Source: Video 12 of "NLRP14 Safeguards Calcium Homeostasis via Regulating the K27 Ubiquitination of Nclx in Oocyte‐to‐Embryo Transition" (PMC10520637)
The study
The authors made Nlrp14 knockout mice and compared their eggs with control eggs, testing what NLRP14 does in calcium handling, mitochondria and early development.

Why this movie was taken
It follows calcium inside mitochondria during parthenogenetic activation (activation without sperm, with 10 mM SrCl2 in calcium-free medium). The supplement lists Video 12 as control oocytes (Nlrp14+/+ or +/−) and Video 13 as knockout; the file numbering leaves some doubt about which of the two this is. Metaphase-II oocytes were injected with mRNA for Mt-GCaMP6s, a calcium sensor targeted to mitochondria (green, brighter when calcium rises). Time-lapse confocal; one field with several oocytes, an overview inset at top right and a time bar at bottom right. The printed clock runs from 0 to 2 h 52 min over 100 frames, about 104 s apart if evenly spaced. Whether clock zero is the moment of strontium addition is not stated. Scale bar 150, presumably µm.

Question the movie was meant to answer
Does mitochondrial calcium signal change in these oocytes during activation, and if so, how and when?

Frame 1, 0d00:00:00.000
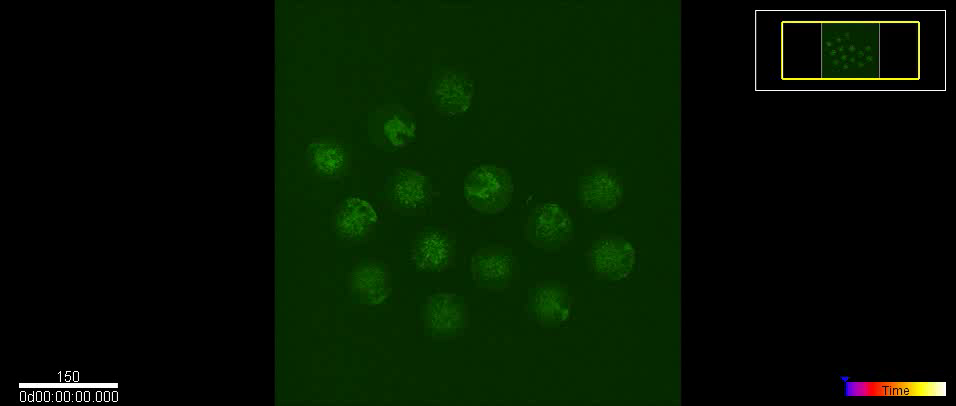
These 14 mouse eggs should be paused at metaphase II, and most show only a low or moderate signal, but the upper central egg is lit diffusely out to its edge and is probably caught in a pulse. Strontium may therefore already be acting. Mt-GCaMP6s marks a granular mitochondrial population through most eggs, but two have it gathered into dense, irregular masses, leaving much of the cytoplasm available to view separately. That clustering could reflect poorer egg condition or the optical plane. Brightness at one edge of several eggs might be mitochondria in a polar body or around the cortical spindle. Sensor expression and focus also differ between eggs, so brightness here cannot rank their calcium.

In mouse eggs generally, strontium enters through channels such as TRPV3 and promotes repeated calcium release from the endoplasmic reticulum through IP3 receptors (PMC7846092). These pulses, acting through CaMKII, end the metaphase arrest. Neighbouring mitochondria can take up part of each pulse through the mitochondrial calcium uniporter, which stimulates ATP production, and ATP powers the pumps that refill the stores. The experiment asks whether mitochondria follow this signalling. Strontium may itself bind the sensor, so a rise need not be purely calcium. The genotype remains uncertain.

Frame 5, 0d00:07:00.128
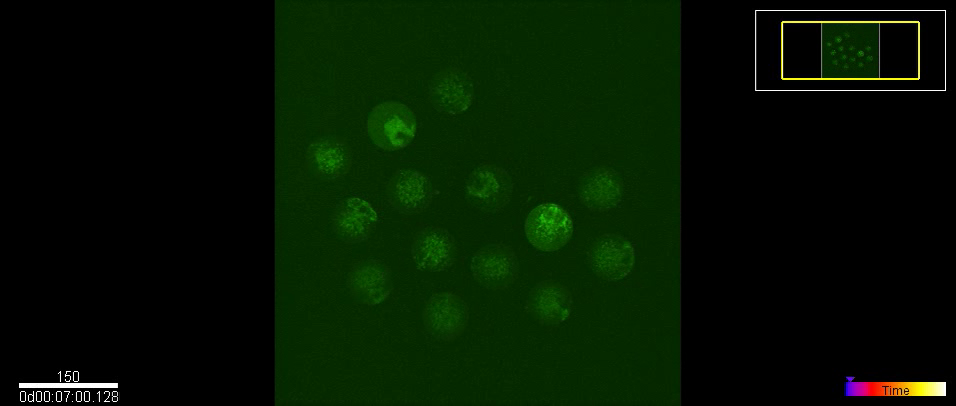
Individual eggs are now firing ion pulses on their own schedules. One egg right of centre brightens between 3.5 and 5 minutes and is still bright at 7; the clumped egg toward the upper left joins only in the last interval. The upper central egg's diffuse glow at clock zero is gone by 1.5 minutes, which fits the end of a pulse. The other eggs do not pulse; their signal slips by about a tenth, so the rises are specific to the firing eggs rather than to the lamp or focus.

Probably, strontium sensitises IP3 receptors until each egg's store crosses its own release threshold. In the right-hand egg, granular mitochondria brighten, consistent with uptake, but the whole cytoplasm also lights up. In the clumped egg both the cytoplasm and the mitochondrial mass brighten, the cytoplasm proportionally more. Some sensor is therefore probably untargeted and reporting cytosolic calcium or strontium, so whole-egg brightness alone overstates mitochondrial uptake. The coarse sampling cannot show whether the sustained brightness is one long pulse.

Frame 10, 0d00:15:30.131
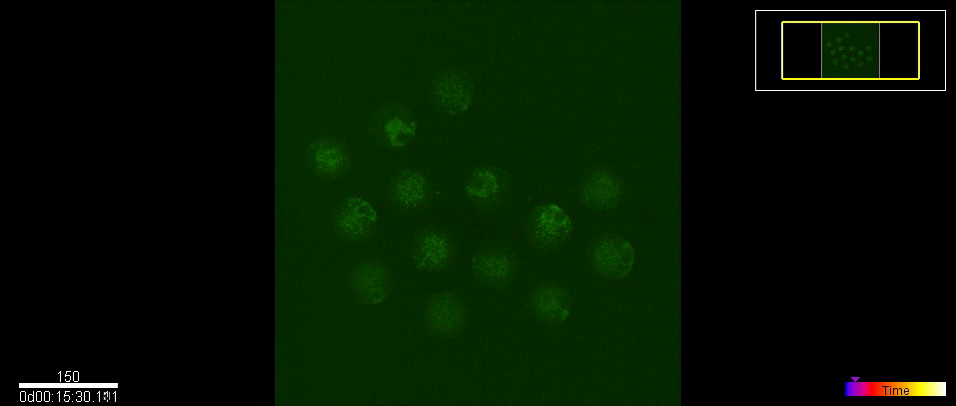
The eggs complete their ion pulses and return to rest, each on its own timing. The egg right of centre and the clumped egg both stay bright through 10.5 minutes and lose their cytoplasmic glow by 12. The upper central egg fires between 8.5 and 10.5 minutes, is still bright at 12 and is near baseline by 14. The other eggs show no clear pulse, and by 15.5 minutes none is firing.

The right-hand egg was elevated in every frame for at least 5.5 minutes, which favours one long pulse, though sampling could hide a brief dip. Recovery probably reflects IP3 receptors closing while ATP-driven pumps clear the cytosol. In the right-hand egg, mitochondria still stand out at 12 minutes, after the cytoplasm has dimmed, then fade almost to their starting level by 15.5. That fits uptake followed by slower mitochondrial export, but denser sensor there could contribute.

Beneath the pulses, resting signal sinks: eggs that have not fired are about a third dimmer than at the start, while their granules stay equally distinct, so defocus is an unlikely cause. Mitochondrial unloading, a pH change or some bleaching could explain it.

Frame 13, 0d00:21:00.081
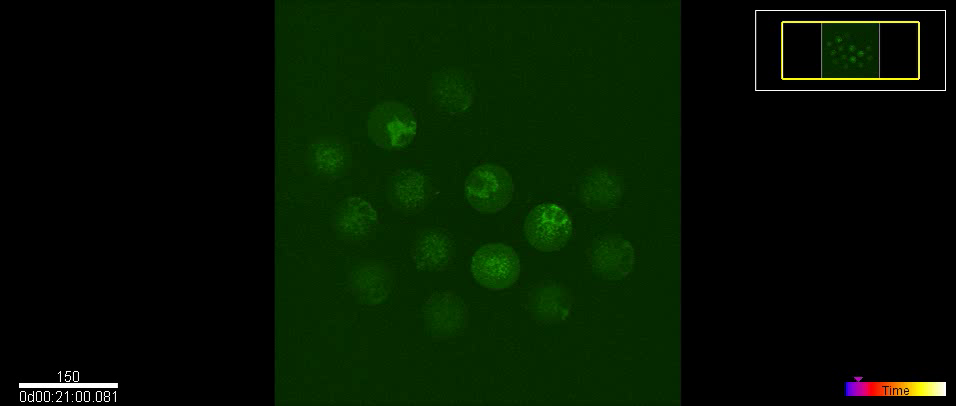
The activated eggs have begun repeating their pulses, so this is oscillation rather than a single response to strontium. The clumped egg fires again between 15.5 and 17.5 minutes, the right-hand egg between 17.5 and 19, and two central eggs, one above the other, between 19 and 21; at least one of that pair had not clearly fired before. All four are still bright at 21 minutes, while the others remain near baseline.

The right-hand egg's two onsets are about 12.5 to 15.5 minutes apart, the clumped egg's about 8.5 to 12.5. This gap probably reflects store refilling and IP3 receptor recovery, with each egg keeping its own clock. Neighbours firing close together need not be coupled.

Granular mitochondria brighten in the right-hand and lower central eggs, consistent with renewed uptake. Diffuse signal fills each firing egg out to its edge, though, so overlying cytosolic sensor could account for part of that rise.

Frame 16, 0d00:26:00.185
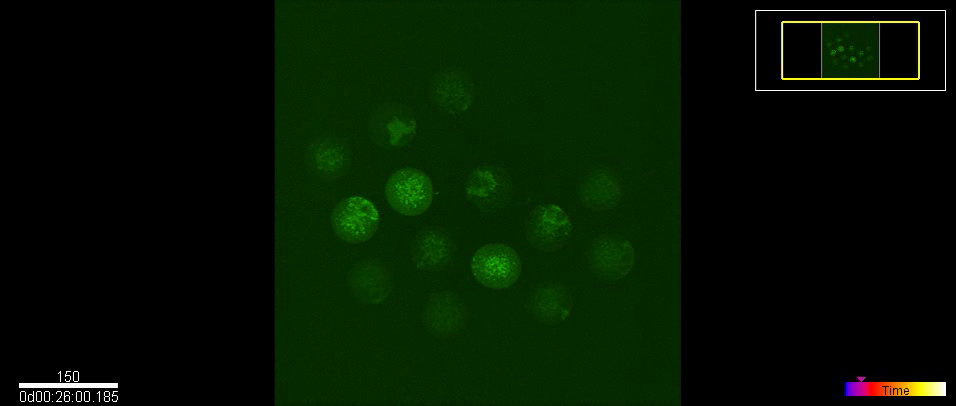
More eggs are joining the activation response while earlier responders recover. The egg at left fires between 21 and 22.5 minutes and the upper-left-central egg between 24.5 and 26, the first clear pulse seen in either. The clumped and right-hand eggs lose their cytoplasmic glow by 22.5, and the upper central egg by 26. In the right-hand egg this second pulse lasted under 5 minutes, against at least 5.5 for the first. A longer first pulse is common in activating mouse eggs, perhaps because it draws on fuller stores, but one egg is thin evidence.

The lower central egg has stayed elevated for at least 5 minutes. Its granular mitochondria become more prominent after 21 minutes, while the diffuse glow around them does not rise and may weaken. That strengthens the case for gradual mitochondrial uptake, since cytosolic sensor alone should not increase this contrast, though a small focus shift could. The right-hand egg's mitochondria again outlast its cytoplasmic glow, then fade.

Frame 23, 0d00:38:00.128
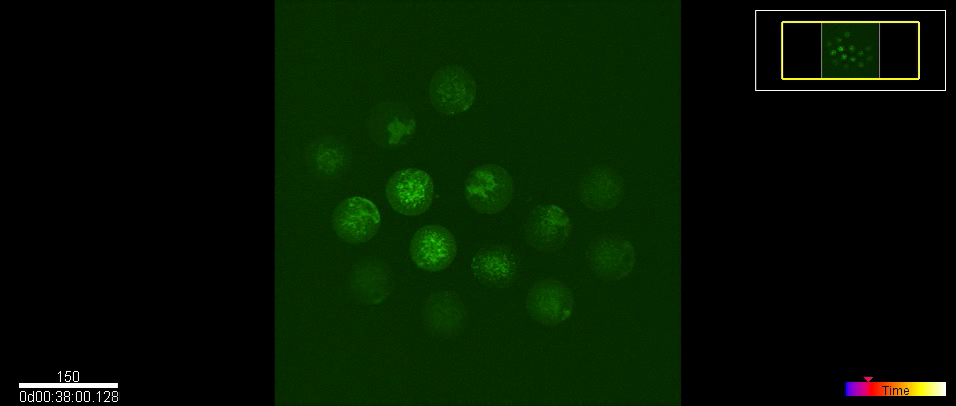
The eggs now separate into two rhythms: brief, repeating pulses and a prolonged first response. The clumped and right-hand eggs fire for the third time, both between 28 and 29.5 minutes, and settle by 34.5. Their onset gaps, about 10.5 to 14 and 9 to 12 minutes, suggest a fairly steady refill-and-recovery cycle. The upper central egg fires again between 36.5 and 38, some 15.5 to 19 minutes after its last onset.

By contrast, the left and upper-left-central eggs are still elevated after at least 15.5 and 12 minutes with no return to rest in any frame, and the lower central egg held for at least 15.5 before losing its cytoplasmic glow by 38. This supports the longer-first-pulse idea, which matches mouse eggs in strontium elsewhere (PMC7846092). Slower calcium clearance or sustained strontium entry could explain it. In the lower central egg, granular mitochondria again outlast the cytoplasm.

Recruitment continues: the dim top egg fires between 26 and 28 minutes and stays elevated, the lower-right egg rises from 31.5, and the egg left of the lower central one fires by 36.5. Eggs that have not yet fired reach their dimmest resting level at about 31.5 minutes, roughly half their starting signal.

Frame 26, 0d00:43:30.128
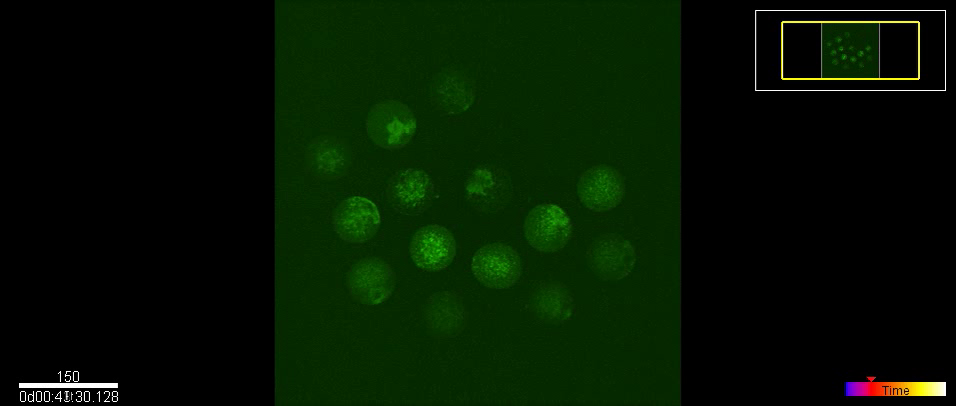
The eggs continue to cycle on independent clocks, and more are being recruited. The far-right upper egg fires between 38 and 40 minutes and the lower-left egg between 41.5 and 43.5, the first clear pulse noted in each. The right-hand egg fires a fourth time by 41.5 and the clumped egg by 43.5, so two eggs whose third onsets fell together now separate. The upper and lower central eggs have also drifted apart, which weakens any case for coupling.

Several long first pulses end. The upper-left-central egg recovers by 40, after 12 to 15.5 minutes, the lower-right egg by 41.5, after 8.5 to 12, and the top egg by 43.5, after 13.5 to 17.5. In the upper-left-central egg the cytoplasm darkens while granular mitochondria stay bright, then fade by 43.5, again fitting slow mitochondrial export. The lower central egg shows the other phase: its mitochondria fade until 41.5, then the cytoplasm relights by 43.5, probably from renewed release once its stores recovered.

The left egg remains elevated after at least 21 minutes, perhaps reflecting weak clearance or sustained strontium entry.

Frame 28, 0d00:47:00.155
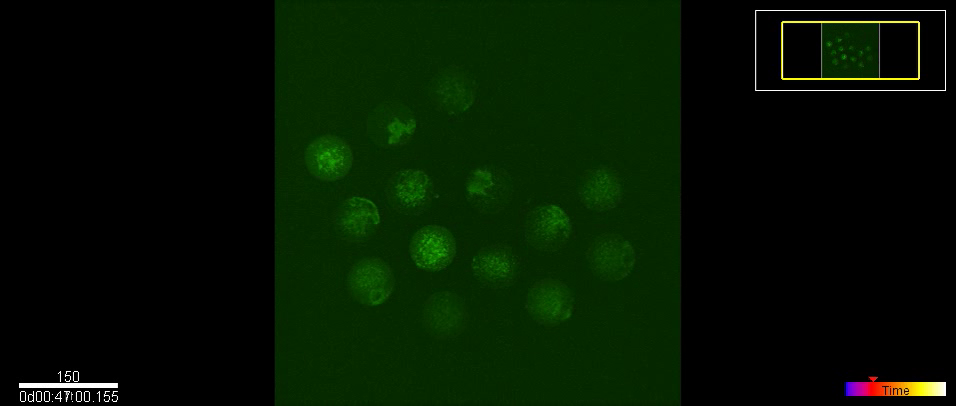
The eggs that responded earlier are now clearing their pulses while others start. The left egg finally loses its cytoplasmic glow between 45 and 47 minutes, so its first pulse lasted 22.5 to 26 minutes. Slow clearance or continued strontium entry delayed recovery without abolishing it. The lower central egg's second pulse also ends by 47, after under 5.5 minutes against at least 15.5 for its first, so the longer-first-pulse idea gains support. Its granular mitochondria still outlast the cytoplasm.

The far-right upper egg is an exception: its first noted pulse ended by 45, after under 7 minutes. Eggs probably differ in strontium entry, store content or pump capacity, although an earlier pulse before recording is possible.

The right-hand egg ends its fourth pulse by 45 and the clumped egg by 47, keeping their short-pulse rhythm. The far-left egg fires by 45, its first clear pulse noted, and the lower-right egg fires again by 47. The egg left of the lower central one stays elevated after at least 10.5 minutes.

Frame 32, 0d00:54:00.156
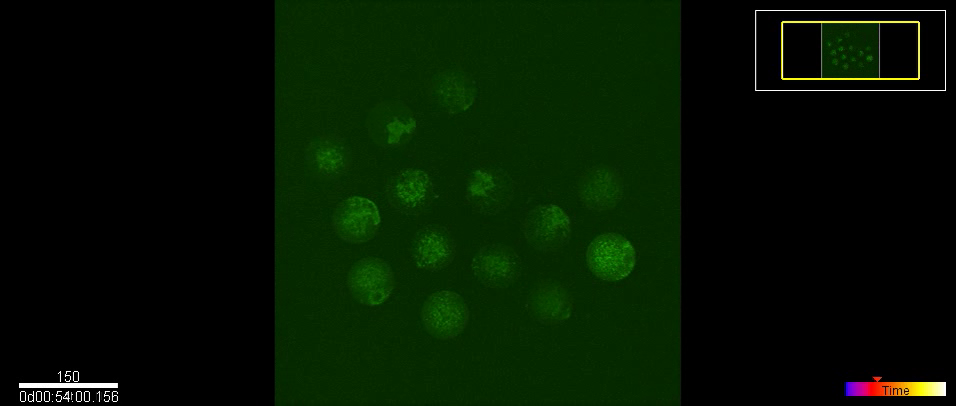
Recruitment is now complete: the bottom egg fires between 48.5 and 50.5 minutes and the far-right lower egg between 52 and 54, the first clear pulse noted in each, so every egg has now pulsed. Delayed starts probably reflect differences in strontium entry or store threshold. The top egg fires again between 48.5 and 50.5 and has recovered by 54; it looks weak only because the egg is dim, since its signal rises by more than half, as in its first response.

Prolonged first responses are giving way to short ones. The egg left of the lower central one loses its cytoplasmic glow by 50.5, after 12 to 16 minutes. The upper-left-central egg fires again by 48.5 and clears by 52, under 5 minutes against at least 12 for its first pulse. The left egg recovers enough to refire by 52. Clearance therefore seems to improve after the first pulse, or less ion is released. The lower-left egg remains elevated after at least 10.5 minutes.

Granular mitochondria again outlast the cytoplasm in recovering eggs and become somewhat sharper in the bottom egg during its pulse, consistent with gradual uptake.

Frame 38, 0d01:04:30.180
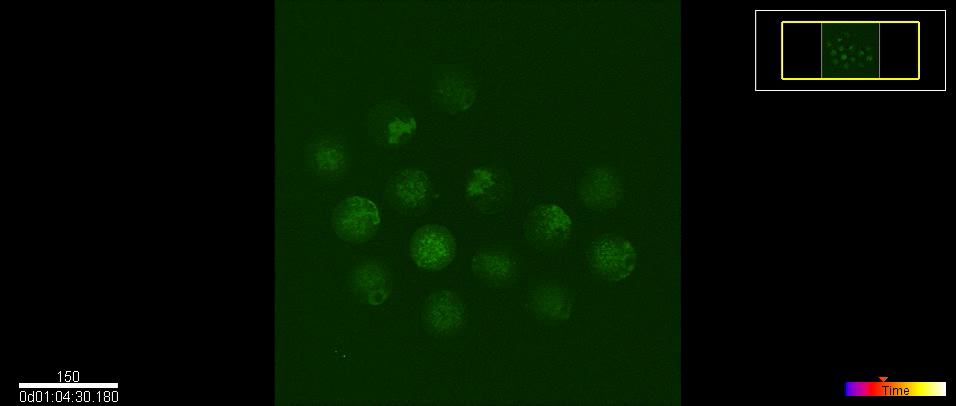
The activated eggs have mostly moved into repeat pulsing, with short bursts replacing their long first responses. The lower central egg fires by 55.5 minutes and clears by 59. The upper central egg fires by 57.5 and clears by 61; the far-right upper egg's pulse appears only around 57.5. The left egg ends its second pulse by 55.5, in under 5 minutes against more than 22 for its first, then refires by 62.5 together with the egg left of the lower central one. The bottom, far-right lower and lower-left eggs lose their prolonged glow around 61.

The right-hand and clumped eggs fire by 59 and 61, about 16 to 19 minutes after their last onsets, with no pulse in any frame between. Their gaps were 9 to 15.5 minutes earlier, so stores are probably refilling more slowly or excitability is waning.

The right-hand egg gives good evidence for uptake: its cytoplasm lights first, its mitochondria brighten further by 61 as the cytoplasm begins to dim, then they outlast the cytoplasmic glow. That lag is hard to explain by cytosolic sensor alone, though focus could contribute.

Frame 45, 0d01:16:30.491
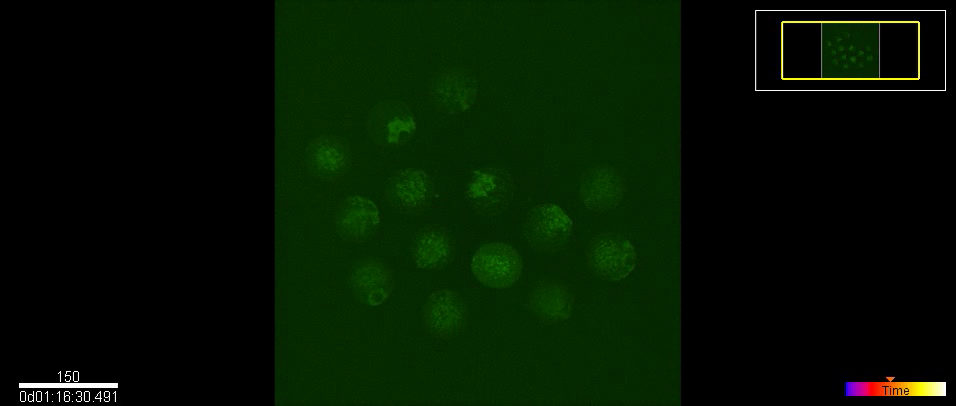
The eggs fall largely quiet, suggesting that the activation rhythm is slowing. The left egg and the one left of the lower central egg lose their cytoplasmic glow by 66 minutes, and no egg is clearly firing in the frames examined from then until 74.5. A very short pulse could be missed, but overlapping pulses were common earlier. The clumped and right-hand eggs show no clear new pulse for at least 15 minutes after their last onsets, which strengthens the case for lengthening intervals.

The lower central egg breaks the silence, lighting out to its edge by 76.5, about 19 to 22 minutes after its previous onset. Release and sensor therefore still work, so bleaching alone cannot explain the lull. Calcium-free medium may slow store refilling, or IP3 receptors may be losing sensitivity.

In the egg left of it, granular mitochondria outlast the cytoplasmic glow at 66, then dim gradually, again fitting slow mitochondrial export.

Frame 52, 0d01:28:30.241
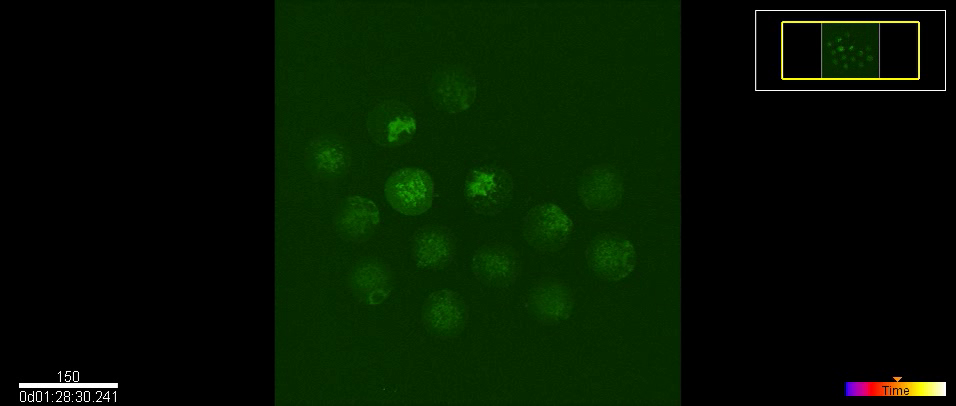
The eggs resume pulsing after the lull, so their release machinery has slowed rather than shut down. The left egg fires between 78 and 80 minutes and the dim top egg with it, the upper central egg by 83.5, the clumped egg by 85 and the upper-left-central egg by 88.5. The clumped and upper central eggs fire about 22.5 to 26 and 24 to 28 minutes after their last onsets, and the right-hand egg has been quiet for nearly 30; no pulse appears in any frame between. Slower store refilling without external calcium is a likely cause.

The clearest evidence yet for mitochondrial uptake comes from the two eggs whose mitochondria are clumped apart from much of the cytoplasm. In the upper central egg, the cytoplasm lights by 83.5, the mitochondrial mass brightens strongly by 85 while the cytoplasm holds level, and it stays bright after the cytoplasm clears by 87. The clumped egg's mass likewise outlasts its cytoplasmic glow at 88.5. This lag fits uptake of released ion followed by slow export. Clumping, whatever its cause, has not stopped either egg oscillating.

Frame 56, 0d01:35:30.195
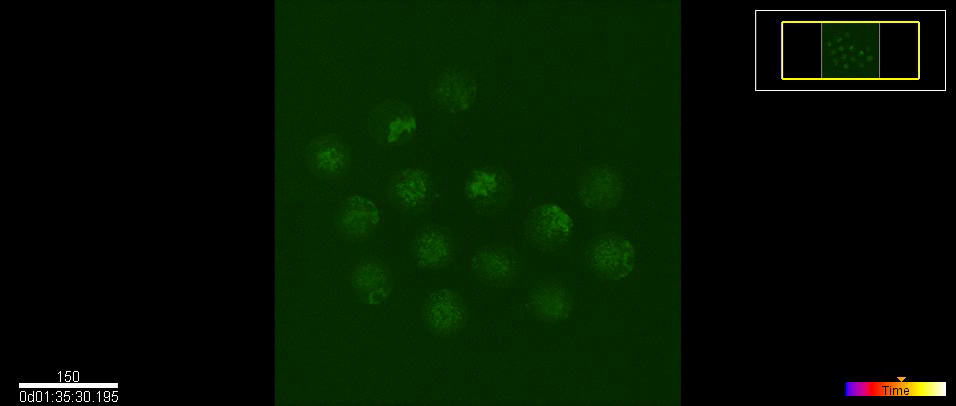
The right-hand egg breaks its long silence by 90.5 minutes, about 30 minutes after its last onset, against 9 to 15.5 early on. With no pulse in any frame between, its rhythm has slowed while its recovery has not: the cytoplasm has largely cleared by 92 minutes. Pumps therefore probably still have enough ATP, and the delay lies more in store refilling or IP3 receptor sensitivity.

The upper-left-central egg loses its cytoplasmic glow by 90.5, leaving bright granular mitochondria that fade by 95.5. The right-hand egg repeats this sequence, and the mitochondrial masses of the upper central and clumped eggs also decline. GCaMP6s generally releases calcium within seconds, so a fade lasting minutes probably reflects slow mitochondrial export, which in other cells occurs mainly through the sodium–calcium exchanger NCLX (PMC7770107).

No egg is clearly firing by 95.5. With pulses this sparse, mitochondria unload most of each load before the next; the right-hand and upper central eggs settle slightly above their pre-pulse level and the clumped egg returns to its own.

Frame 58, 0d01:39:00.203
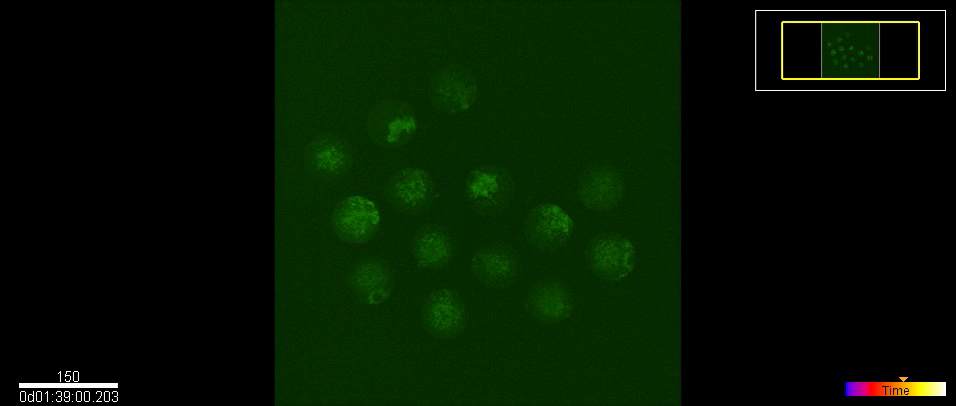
The left egg starts a new release cycle while the other eggs show no clear new pulse, so activation continues as sparse, unsynchronised oscillation. Its cytoplasm lights out to the edge between 95.5 and 97.5 minutes, about 15.5 to 19.5 minutes after its last noted onset. That nearly matches its preceding gap of 15.5 to 19 minutes, whereas the one before was only about 9 to 12. Its rhythm therefore slowed and then held roughly steady, probably because stores still refill, but more slowly, without external calcium.

By 99 minutes its mitochondrial network stands out more sharply while the diffuse glow persists without a clear further rise. The order is again cytoplasm first, then mitochondria, consistent with uptake through the uniporter, though a small focus shift could sharpen the network too. The mitochondrial masses in the clumped and upper central eggs have stopped fading, suggesting that unloading from their last pulses is complete.

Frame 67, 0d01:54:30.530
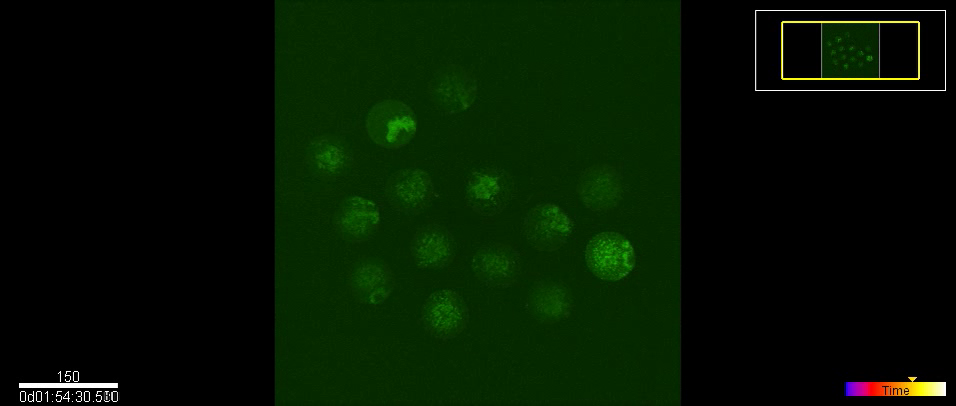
The eggs keep activating through sparse, unsynchronised pulses, and some long-quiet eggs refire. The egg left of the lower central one fires between 99 and 101 minutes, the bottom egg by 104, the lower central egg by 107.5, the left and clumped eggs by 113 and the far-right lower egg by 114.5. The lower central egg's gap is about 30 to 33 minutes against 19 to 22 before, and the clumped egg's about 26 to 29.5, with no pulse in any frame between. Slower store refilling or declining IP3 receptor sensitivity remains likely, but not in every egg: the left egg's gap, about 13.5 to 17.5 minutes, has not lengthened.

Recovery stays fast: the left egg clears by 101, within 5.5 minutes of its previous onset, so clearance pumps still work well.

The lower central egg separates the compartments clearly. Its cytoplasm glows at 107.5, its mitochondria stand out more by 109.5, and they outlast the cytoplasm at 111 before fading by 114.5. The egg beside it also lights diffusely first, then in granules. Both fit delayed uptake and slower export. The bottom egg's mitochondria instead stay about a quarter above their pre-pulse level, as if part of the load were retained.

